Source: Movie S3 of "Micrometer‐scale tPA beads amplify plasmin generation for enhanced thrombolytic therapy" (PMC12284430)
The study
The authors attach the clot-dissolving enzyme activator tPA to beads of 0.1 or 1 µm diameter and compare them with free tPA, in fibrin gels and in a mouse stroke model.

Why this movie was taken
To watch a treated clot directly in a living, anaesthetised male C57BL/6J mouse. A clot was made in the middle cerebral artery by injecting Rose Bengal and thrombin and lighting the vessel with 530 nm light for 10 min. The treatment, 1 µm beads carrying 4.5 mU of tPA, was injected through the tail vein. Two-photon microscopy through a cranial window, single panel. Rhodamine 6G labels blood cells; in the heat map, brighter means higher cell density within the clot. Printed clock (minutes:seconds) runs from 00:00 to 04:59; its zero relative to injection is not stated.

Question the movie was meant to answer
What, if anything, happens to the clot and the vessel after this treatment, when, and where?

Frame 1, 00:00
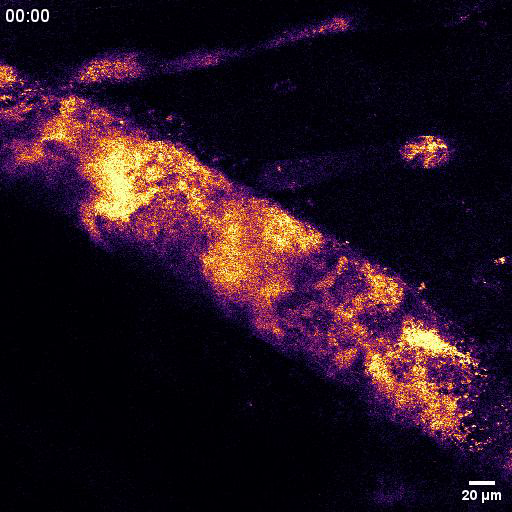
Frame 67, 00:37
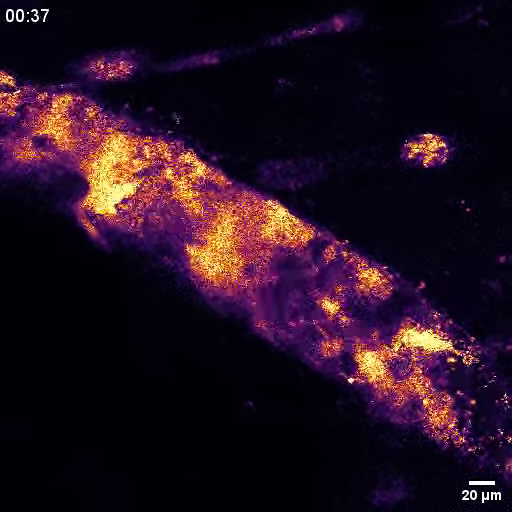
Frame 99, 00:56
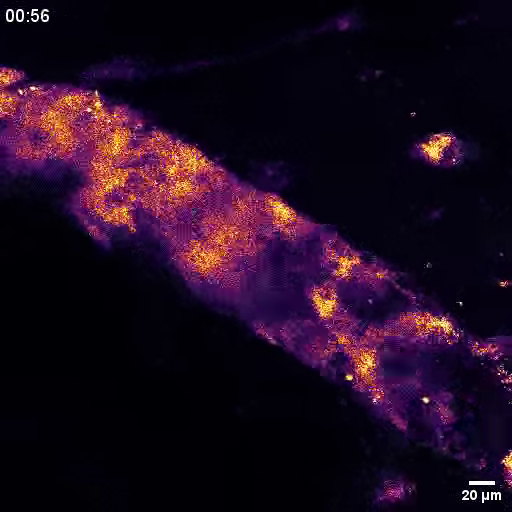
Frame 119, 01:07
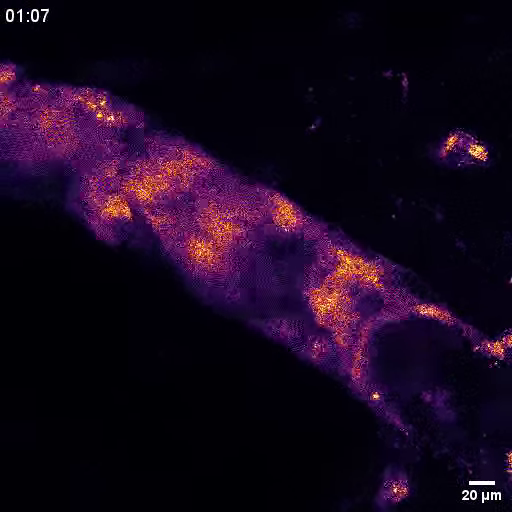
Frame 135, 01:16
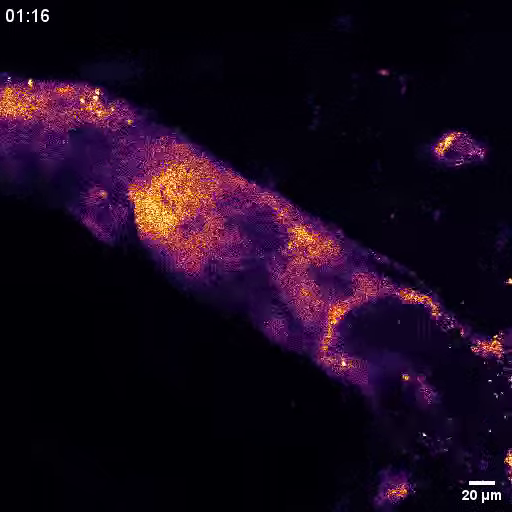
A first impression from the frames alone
Expulsion follows an accelerating creep-to-rupture course, which might be predictable beforehand. Seen: motion rises from about 0.3 µm/s, to about 3 µm/s after 01:08, to tens of µm/s at 01:28-01:29, and then the clot clears the segment within one frame interval. It first shortens because the front holds, then stretches a tether, then the front yields. Established: soft gels under constant load can creep and then accelerate as bonds fail and load passes to the survivors. Inference: plasmin or pressure may drive such progressive bond failure, so early strain rate could forecast embolization. Acceleration alone does not show that tPA caused it.

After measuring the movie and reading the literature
Clot slips abruptly, then suddenly leaves
In one mouse, a clot treated with enzyme-carrying beads crept for about a minute, began sliding abruptly about 22 seconds before it was swept away, and sped up only in the last few seconds; its early creep gave no reliable forecast.

This is one clot in one mouse; neither repeat nor cause can be tested. No intravital vehicle movie exists and blood pressure is not shown.

The first reader's speeds hold up. Four landmarks crept at roughly 0-0.5 µm/s for the first minute, slid at about 1.5-3 µm/s from 01:07, and the three that could be followed to the end reached 30-46 µm/s before the segment emptied between two frames. The stated order of shape change is only partly right: the tracked stretch first lengthened slightly, shortened after the slide began, and a tether was visible at the end. The downstream front leaves the view, so its holding and yielding are inferred.

The clearest feature is an abrupt start. In four of four landmarks a sudden change of speed at frames 117-120 beats steady acceleration, with bootstrap limits of 116-121. A slide of roughly 30 frames follows, fairly steady in two landmarks, slowing in one and rising in one. A late runaway, fitted as a break at frames 150-151, appears in three of four; the proximal mass lags, so the body is compressed.

Several results limit this. Neighbouring residuals are strongly correlated, so whole-course model comparison is weak even though onset-plus-runaway fits better in all four. Small bursts near 1 µm/s precede the slip in three landmarks, and two quicken gradually over the first 100 frames. The tracker reads slow motion about 20% low.

As a forecast, early creep was unreliable. One of three hindcasts at frame 135 was nearly right, but ten frames later all three missed by 10-32 frames. Inverse-velocity extrapolation was never close. One event cannot rule forecasting out.

What set off the slip is open. Upstream signal fades before it, suggesting an opened lumen, but the imaged plane or tissue shifted at the same time, and a later shift dims that area reversibly. The landmark journeys of about 90-220 px are too long to be this artefact, although two of four static controls were unusable. Loss of attachment under arterial pressure is my preferred inference; a pressure, tone or movement trigger remains possible.

The free-tPA movie, one animal, shows no expulsion. The source reports immediate sloughing and attributes it to plasmin, with stills two minutes apart and Doppler traces of both gradual and step form. Delayed gel failure, fibrin fatigue and clot displacement under alteplase are known. What remains new is the timing within a single embolization.

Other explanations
1. One continuous creep-to-rupture process with predictive early strain rate (about 15%). For: rising order of speeds; early quickening in 2 of 4 landmarks; an exponential late phase (time constant about 3-4 frames in 3 of 4). Against: onset test 4 of 4. Hindcasts (true about 157.5; 3 landmarks): N=84 gives 369 (3 of 3); N=110, no fit in 2 of 3 on all data; N=135, 144/160/144 on all data, so one is nearly right by 13 s ahead; but N=145 then gives 168/190/168 and N=150 gives 175/195/179. Fits from frame 100 give 420-435 at N=135-150 and merely the next frame at N=153. Inverse velocity: none at 135-145, 307-314 or none at 150, 188-218 at 153. Forecasting is therefore unreliable here, not disproved in general.
2. Tissue, vessel-tone or pressure change triggers release (about 20%; may combine with the best account). For: the reference shifts from about frame 84, before the slide; a second excursion at frames 316-336 accompanies dimming of the re-formed aggregate (mid-clot 83 to 37, recovering to about 50). Against: the onset occurs while the reference is nearly still (457-461). Direction of cause unknown.
3. Spontaneous expulsion unrelated to tPA (about 7%). For: untreated thrombin-clotted MCA recanalised in 37% of mice within 20 min and 20% after 2 h (different model). Against: saline and plain-bead groups, 0 of 5 each reperfused here by Doppler.
4. Focus artefact as the whole explanation (<3%). Landmarks travel about 90-220 px; the low cell moves <=4 px and the round cell <=10 px by matching. Not clean: the round cell's centroid shifts 32 px in x through shape change, and the dim vessel (-41 px) and side pocket (+26 px) failed as static controls.
5. Independent jumps (<3%): onset is shared by 4 of 4, although small earlier bursts are not shared.

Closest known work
Nearest: PMC12284430 (source, opened in passages): same event, reported as immediate whole-clot sloughing. Left as new: the timing within it, an abrupt slip about 22 s before loss and a late runaway.
PMC10933735 (opened in passages): model of protein-gel delayed failure, strain-rate minimum, finite-time singularity, Monkman-Grant forecasting. Same hypothesis; a gel under constant stress, not a clot; not reproduced as a usable forecast here.
PMC12520524 (opened in passages): fatigue and molecular creep of synthetic fibrin gels proposed for embolization; no in vivo tracking in what I read.
PMC11575800 (opened in passages): in vitro MCA model, alteplase-treated clots recanalise by distal displacement; pressure gradient and compaction matter. Same route; no matching speed course in what I read.
PMC4092233 (opened in passages): spontaneous MCA recanalisation in C57BL/6J mice by Doppler.
PMC9334526 (opened in passages): Rose Bengal retinal artery clots reperfuse over days.
PMC6824579: not openable, not used as evidence.

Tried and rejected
Corrected from the first draft: (a) not every landmark has the second break, the proximal mass does not; (b) inverse velocity never gave a usable date, even 2-3 s ahead; (c) one of three N=135 hindcasts was nearly right; (d) independent-sample BIC overstated the case, so a block-bootstrap onset test was added; (e) in-place upstream loss is no longer called shown; (f) the pause at frames 100-116 may be optical.
Dense optical flow timed out near frame 141 but agreed on order (about 0-0.3 px/frame before frame 115, 0.7-1.5 after). Two fitting scripts failed (a check empty, a check crashed at the hindcast) and were redone. No repeated frames (minimum difference 2.2); the 10-frame spikes look like video keyframes (inference). A second acceleration in the re-formed aggregates cannot be tested because it coincides with the second excursion.

